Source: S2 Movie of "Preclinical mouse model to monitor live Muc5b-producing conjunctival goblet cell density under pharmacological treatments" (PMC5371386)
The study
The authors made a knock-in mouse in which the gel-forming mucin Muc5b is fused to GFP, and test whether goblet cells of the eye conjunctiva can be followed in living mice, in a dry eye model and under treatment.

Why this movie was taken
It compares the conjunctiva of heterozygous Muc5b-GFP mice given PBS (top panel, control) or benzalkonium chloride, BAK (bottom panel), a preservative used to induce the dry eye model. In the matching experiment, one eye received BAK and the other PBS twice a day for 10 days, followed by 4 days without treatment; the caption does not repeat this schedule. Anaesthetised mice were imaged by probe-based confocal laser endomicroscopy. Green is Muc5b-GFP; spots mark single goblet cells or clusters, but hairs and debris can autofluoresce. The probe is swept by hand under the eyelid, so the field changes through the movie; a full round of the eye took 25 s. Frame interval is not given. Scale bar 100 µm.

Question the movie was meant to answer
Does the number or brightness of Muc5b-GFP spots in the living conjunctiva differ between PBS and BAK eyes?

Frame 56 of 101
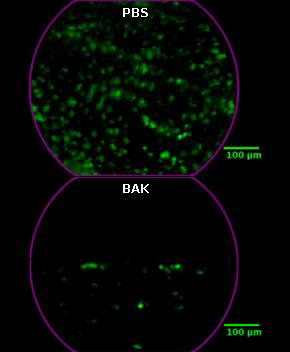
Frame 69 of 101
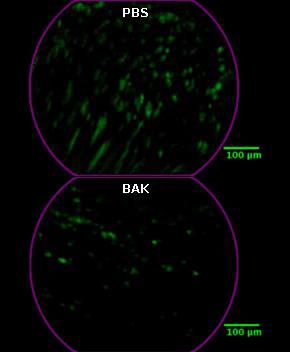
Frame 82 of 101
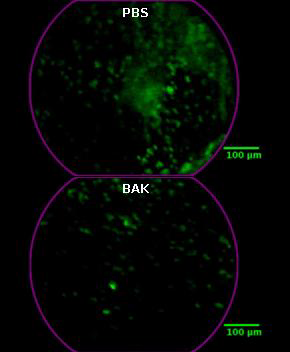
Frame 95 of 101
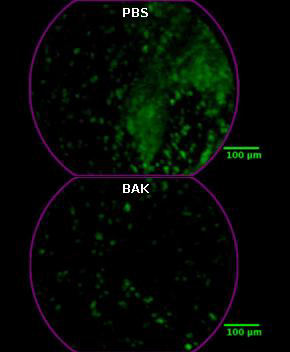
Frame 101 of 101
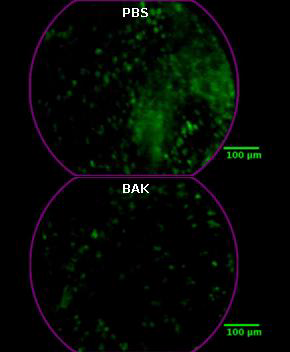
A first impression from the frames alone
A Muc5b-GFP-positive haze is overtaken by the goblet cell layer and draws out a tail, like surface mucus gel sheared by the epithelium. Seen: the haze enters already bright and lags behind the anchored cells. It covers about 130 versus 220 µm late in frames 69-82. In frames 95-101 its core moves about 15 µm and then about 20 µm while cells move nearly 200 µm. Its downstream end tapers along the cells' path, and fine strands appear inside it. Known: secreted gel-forming mucins make a cohesive, viscoelastic gel. Inference: the reporter may show secreted tear-film mucus as well as stored mucin, so this mouse might allow live measurement of mucus clearance. Such haze would also hide goblet cells and bias counts. A soft fold held by the probe could look much the same.

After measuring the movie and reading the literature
Glowing mucus clings while eye cells slide past
In a living mouse eye whose mucus protein Muc5b is tagged green, the core of a cloudy green patch nearly stops while the goblet cells keep sliding past it, so it is probably secreted mucus caught at the imaging probe, although no test has yet shown what it is.

Nobody has rinsed, stained or depth-scanned this haze, so what it is remains untested. What can be tested here is how it moves.

Each green spot in this reporter mouse should be a goblet cell filled with Muc5b. Late in the PBS movie a two-lobed haze without resolvable cells enters. It first travels with the tissue, then its core stalls. In frames 95-101 cells beside it advance about 194 µm while the core moves about 29 µm (scale). The haze tracker recovered 32 of 32 artificial shifts to within 1 px, so this is not a bias. Five flow maps show still patches within the haze while cells move on both sides.

The lag is narrower than the first reader wrote. Over all windows that are mostly haze, only 7 of 20 moving frame pairs are slow and 8 of 20 keep up with the cells. The tail lengthens from 83 to 180 µm and shortens again near the field edge.

The other movie repeats it in part. With the stricter test, haze is slow in 41 of 72 heterozygous pairs and 18 of 37 homozygous pairs, concentrated in 4 of 11 episodes. In the rest it moves mostly with the cells or is mixed. A looser test had given 64 of 90 and 33 of 38. The homozygote shows swirled, filamentous sheets. Wild type shows no large haze in 401 frames, but it is one nearly black panel with no proof of contact.

My explanation, about 70% likely, is secreted Muc5b-GFP mucus between probe and epithelium. Adhesion to the probe would explain a core fixed in the field, and mucus lying on tissue would explain the episodes that move with cells. Both are inferred. A fold of conjunctiva is the main rival. Shear of a viscoelastic gel is not shown, and mucus clearance cannot be measured with material held by the probe.

The source paper describes spots, hairs and debris only; none of its six figures or its table points out haze. The biology is expected: the same group had reported live fluorescent mucus in the vagina and threads in the trachea of this mouse, and particles sticking to the probe. What is left is the conjunctival haze and its separate motion, which I did not find in print in the searches made.

In practice, whole-field spot counts might mask such patches. The predicted loss of counted cells was not seen: spot density was 713 per mm² inside haze and 425 outside.

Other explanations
1. Soft fold or opposing conjunctival face held by the probe, about 17%. For: two smooth lobes; much haze moves with cells. Against: still patches between cell fields moving together, no cells in the core, filamentous sheets in S1. Not excluded.
2. Autofluorescent debris stuck on the probe, about 8%. For: authors report particles sticking to the probe; hairs and particles glow in wild type. Against: 0 of 401 wild-type frames with large haze; larger in ki/ki (n = 1 each).
3. Defocused goblet cells, about 4%. For: some haze moves with cells. Against: core does not.
4. Tracker bias or fixed display pattern, about 1%. Against: 32 of 32 artificial shifts recovered to within 1 px; the haze enters and drifts.

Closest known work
Nearest: PMC5353722 (opened by passages): same mouse, group and method. Reports 'green fluorescent live mucus' in vagina, 'abundant thick fluorescent mucus' in pregnancy, long threads in trachea, and particles sticking to the probe. Same: live secreted-looking Muc5b-GFP. Differs: not conjunctiva, and no motion relative to cells in the passages read. Left as new: only the haze in conjunctiva and its separate motion.
PMC5371386 (opened): same movies, read as spots.
PMC6820527 (opened by passages): moxifloxacin imaging of goblet cells in mouse and rat conjunctiva; no separately moving mucus in those passages.
PMC5596833 (abstract only): MUC5B bundles in piglet trachea move more slowly than surface liquid; other organ, no probe.
PMC8508887 (abstract only): secreted conjunctival mucins in explants, not live.

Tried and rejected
First tracker (14 px radius) saturated; replaced. The large-median haze measure also fires on dense cells in PBS frames 5-64, and the S1 test built on it gave more slow pairs than the stricter block test, so the stricter counts are preferred. Undercounting by haze: not seen; a simple detector found 713 spots per mm² in haze versus 425 outside, with haze texture and a locally dense zone both possible causes. Tail as a sign of rheology: not stable. A treatment effect: the BAK panel has only faint haze in frames 1-9, but one sweep per eye cannot test it.

